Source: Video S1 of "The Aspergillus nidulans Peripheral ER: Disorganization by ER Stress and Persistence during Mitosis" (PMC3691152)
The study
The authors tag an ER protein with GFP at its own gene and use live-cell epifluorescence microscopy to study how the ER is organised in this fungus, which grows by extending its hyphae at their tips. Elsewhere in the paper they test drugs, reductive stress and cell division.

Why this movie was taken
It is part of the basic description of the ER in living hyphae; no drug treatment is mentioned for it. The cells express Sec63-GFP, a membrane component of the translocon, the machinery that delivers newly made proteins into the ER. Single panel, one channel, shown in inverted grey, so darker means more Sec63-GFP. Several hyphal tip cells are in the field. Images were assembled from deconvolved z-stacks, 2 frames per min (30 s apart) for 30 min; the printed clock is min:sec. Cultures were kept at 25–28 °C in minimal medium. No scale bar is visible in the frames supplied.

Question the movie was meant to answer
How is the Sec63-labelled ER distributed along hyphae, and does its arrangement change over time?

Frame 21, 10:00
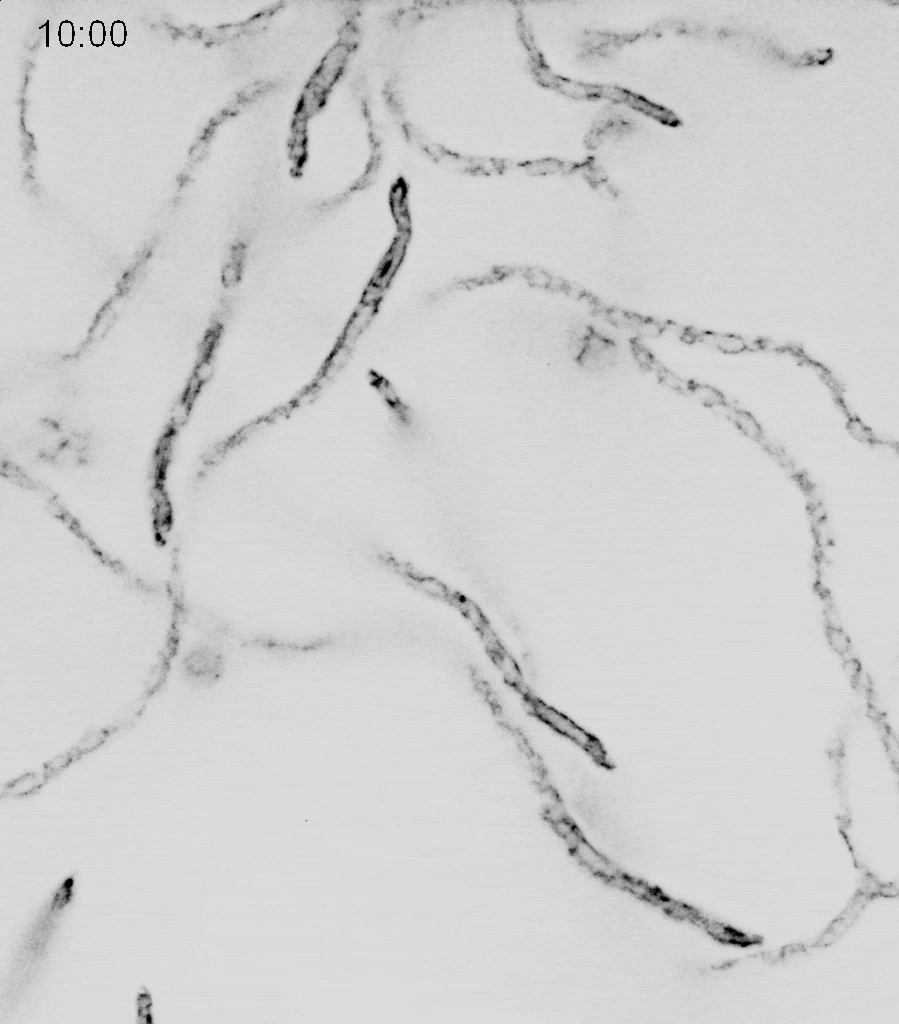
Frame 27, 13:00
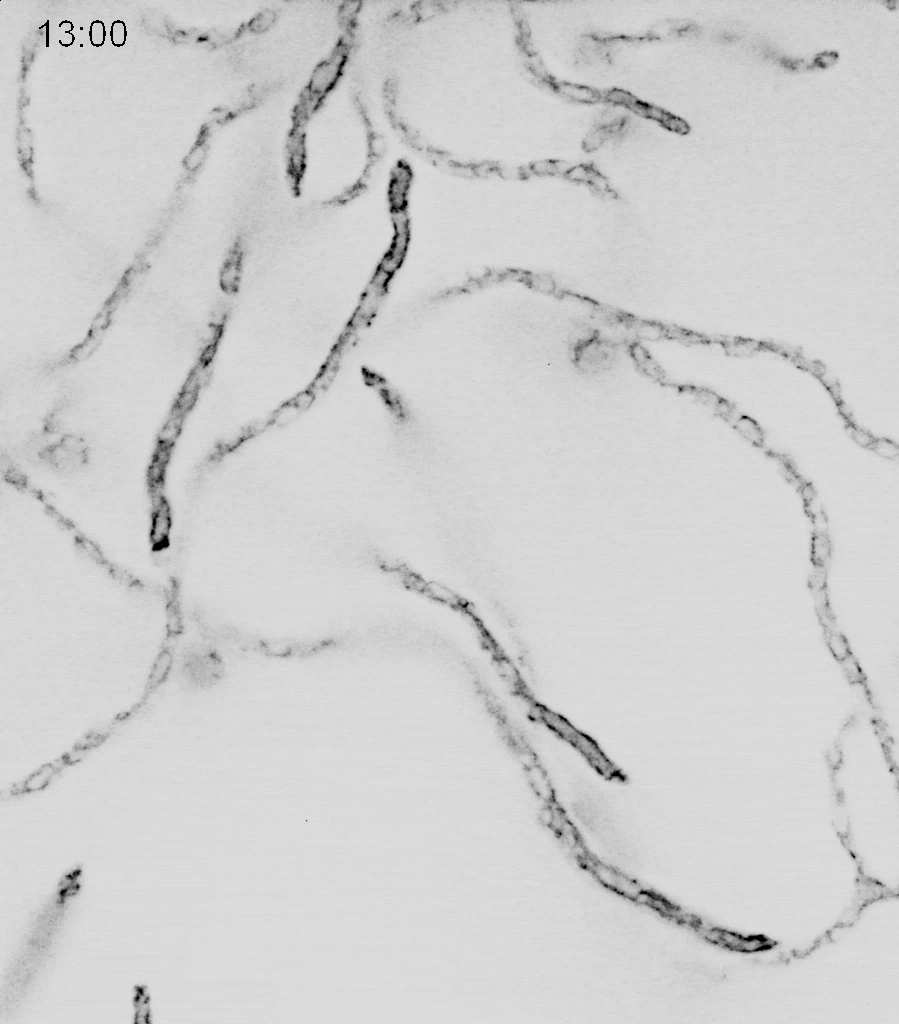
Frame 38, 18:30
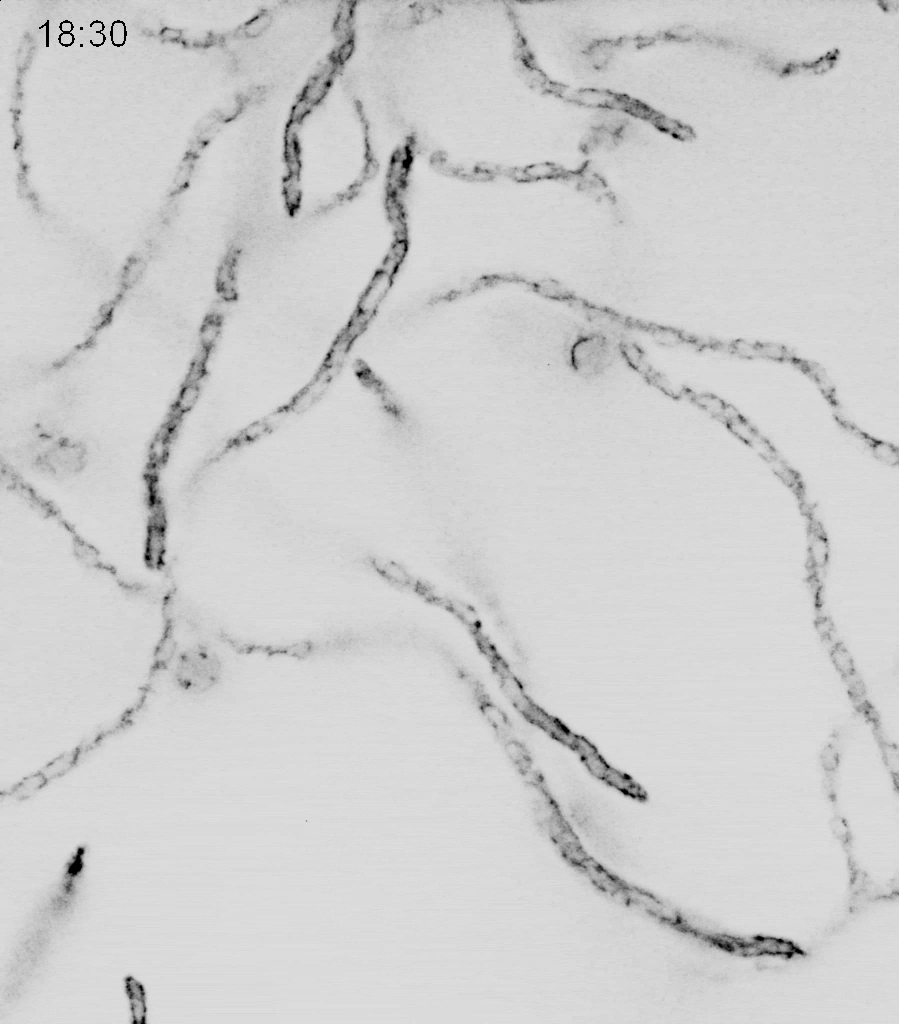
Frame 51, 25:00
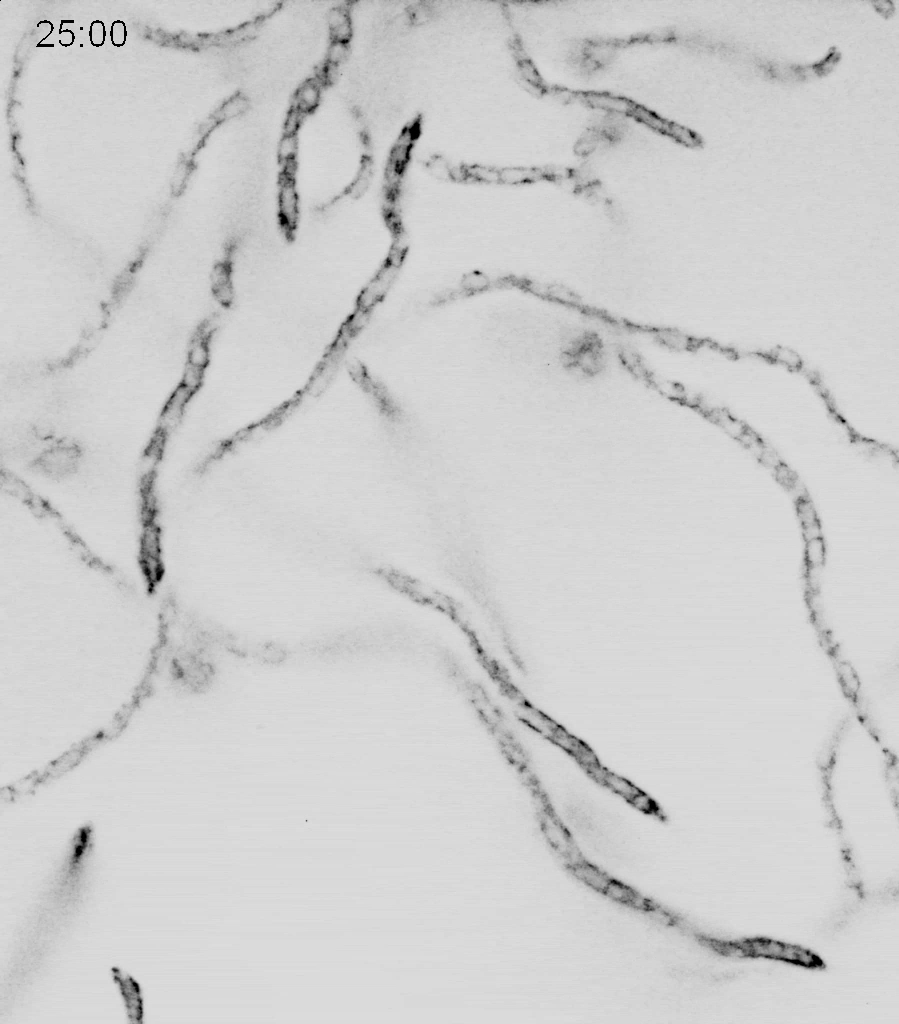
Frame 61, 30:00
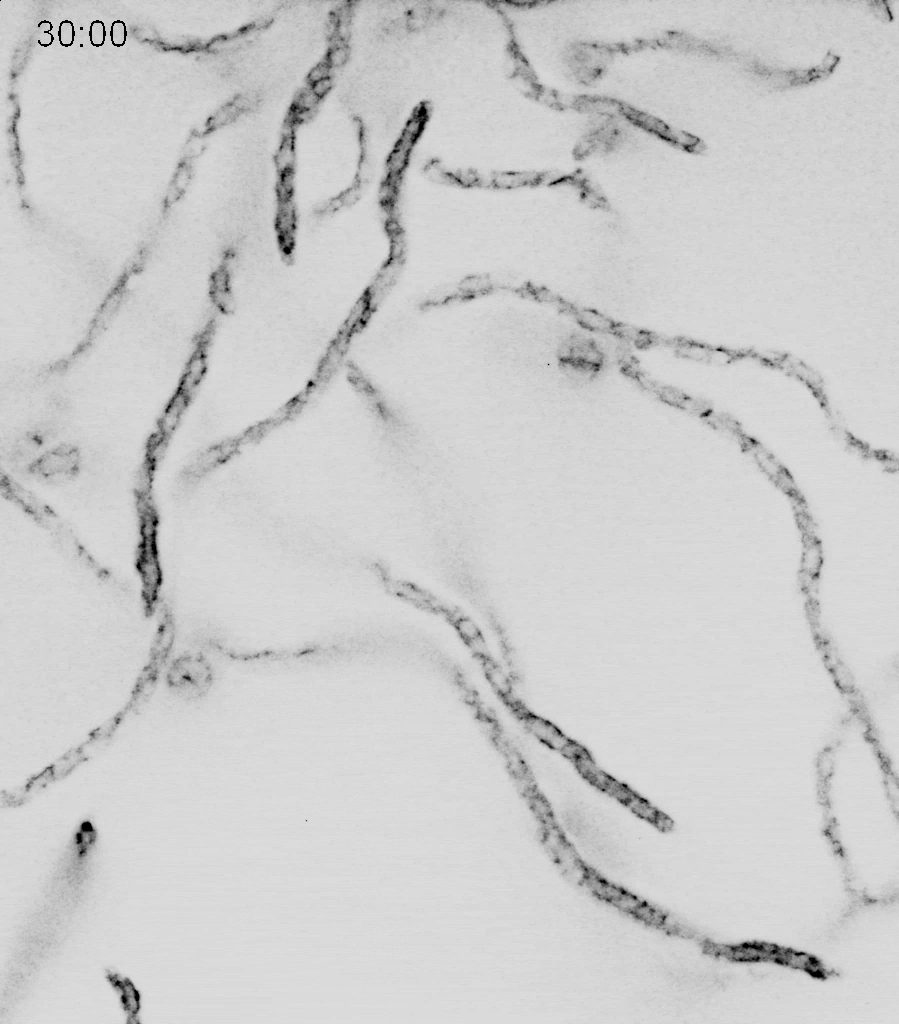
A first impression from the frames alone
The rear edge of the dense apical ER settles at a bend or neck in several hyphae. Frames: from about 20:00-23:00 three hyphae each show a sharp rear edge of Sec63 density that stays nearly fixed while the tip moves on. In the curved hypha it lies at the neck of its bend, in the neighbour at its slight kink, and in the lowest hypha where its direction changed. The upper lower hypha had a similar fixed step at its own kink between about 6:30 and 15:00. Inference: bends record earlier turns or slowdowns, so the ER zone may be anchored to a cortical or cytoskeletal boundary left there, not only held at a set distance from the tip. The edge in the curved hypha blurs by 30:00, so any barrier is leaky. Bends may also tilt the cell through focus, and some lie near crossings.

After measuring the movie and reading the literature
Dense tip ER pauses, but not at bends
In four of six growing fungal threads the back edge of the dense ER near the tip stayed put for minutes while the tip moved on, but these edges were no nearer to bends than random positions, and what holds them is not settled.

The first reader saw the rear edge of the dense Sec63-labelled ER park at bends in growing Aspergillus hyphae and proposed an anchor left there. The test that such an anchor needs came out against it: over 27 measurements in six hyphae, edges lay 13.5 px from the nearest turn, against 14.1 px for random positions (p=0.37). Edges planted at bends with 12 px scatter were detected in 91% of trials. Cytoskeletal and cytosolic markers, also needed, are not available.

Parking itself is partly real. After drift correction and straightening, the edge was near-fixed over successive windows in four of six hyphae. The lowest hypha is clearest: 365-377 px while the tip advanced from 411 to 494. Of the three hyphae named for frames 37-61, only this one holds a steady edge then. The curved hypha has a fixed narrow neck, but its edge moves or is ambiguous. Slowing adds to the impression: tips fell from 4.0 to 0.9 px per frame. The lowest hypha's dim stretch is also blurred, so focus may deepen it, and the display seems rescaled per frame.

Does a nucleus set the edge? The paper says strands accumulate ahead of the leading nucleus, and Figures 1 and 3B show it. I tested this in Video S3, the one hypha with labelled nuclei. Before about frame 28 the edge lay just ahead of the leading nucleus in 24 of 27 frames, against 35% by chance. From frame 37 it did so in none of 25: the nucleus had passed into the dense zone. Over the whole movie, closeness to the nucleus was at chance, and distance to the tip was the steadier measure. In S1, ovals resembling nuclei sit behind the edge or neck in two of six hyphae by eye. So the nucleus is at most a part-time marker of this boundary.

A second idea, that dips mark where tips stood when imaging began, fits four of six hyphae but is not significant (p=0.11). A related study notes phototoxic effects on growth after about 30 images, which may bear on the slowing but does not explain an early slow phase.

What is seen: near-fixed rear edges in four of six hyphae of one field. What is untested: why they stop. The simplest reading is the known polarised apical ER, advancing unevenly in slowing hyphae. The paper neither measures the rear edge nor mentions bends. Bend anchoring is not supported.

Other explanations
1. Anchor at a bend: about 7%. For: kinks near the dim segment in A and D. Against: edge positions match chance with adequate power; C's edge begins 18 px before its turn peak. The marker tests it needs (microtubules, actin, septins, cytosol) cannot be run here.
2. Scar of slow growth at the start of imaging: about 15%. For: mean tip speed 1.3 px/frame in frames 1-7, then 4.0 in frames 8-17; in 4 of 6 hyphae a late dip lies 0-12 px from the starting tip. Against: D (16 px) and F (87 px); no significant link for distance (p=0.11), depth (p=0.07) or turning (p=0.27). C was barely slow at first (2.96 then 3.88). Noticed after looking at the data; growth before frame 1 is unseen.
3. Focus, tilt or a narrow neck lowering signal: about 45% likely to contribute, mostly in C (blur) and A (neck). No cytosolic marker, so not testable; A's neck is not less sharp than its flanks, which speaks against defocus there.
4. Drift or display rescaling: cannot make a step within one frame, but can deepen its look with time.
Rivals 2 and 3 may coexist with the best reading.

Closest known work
PMC3691152 (source, opened): the same dense apical ER ahead of the leading nucleus. Different: no tracking of the rear edge. What is left as new: in 4 of 6 hyphae the edge is near-fixed to the wall for 12 min or more, with no link to bends.
PMC9882835 (A. nidulans wall dynamics, passages opened): phototoxic effects on growth above about 30 images, and frequent turns after microtubule loss; bears on slowing, no ER.
PMC9917509 (opening only): ER diffusion barrier at the yeast bud neck; different cell and structure.
PMC4011870 (opening only): septal actomyosin tangle in Neurospora, a wall-fixed cortical structure; no ER edge.
Seven searches returned no paper on ER rear edges at hyphal bends; this does not prove absence.

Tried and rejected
Bend association by distance and turn angle, with planted-edge check: none. Leading-nucleus boundary: holds in early S3, fails in frames 37-61 (0 of 25), chance overall. Starting-tip scar: not significant. Wall against tip frame correlation at a 12-frame lag: mixed; the wall frame is clearly better in E, and in C early only (0.53 against 0.00; late 0.69 against 0.66); A favours the tip frame early (0.66 against 0.43); F does not separate. The first detector jumped between steps and E's first tip track failed (retracked).

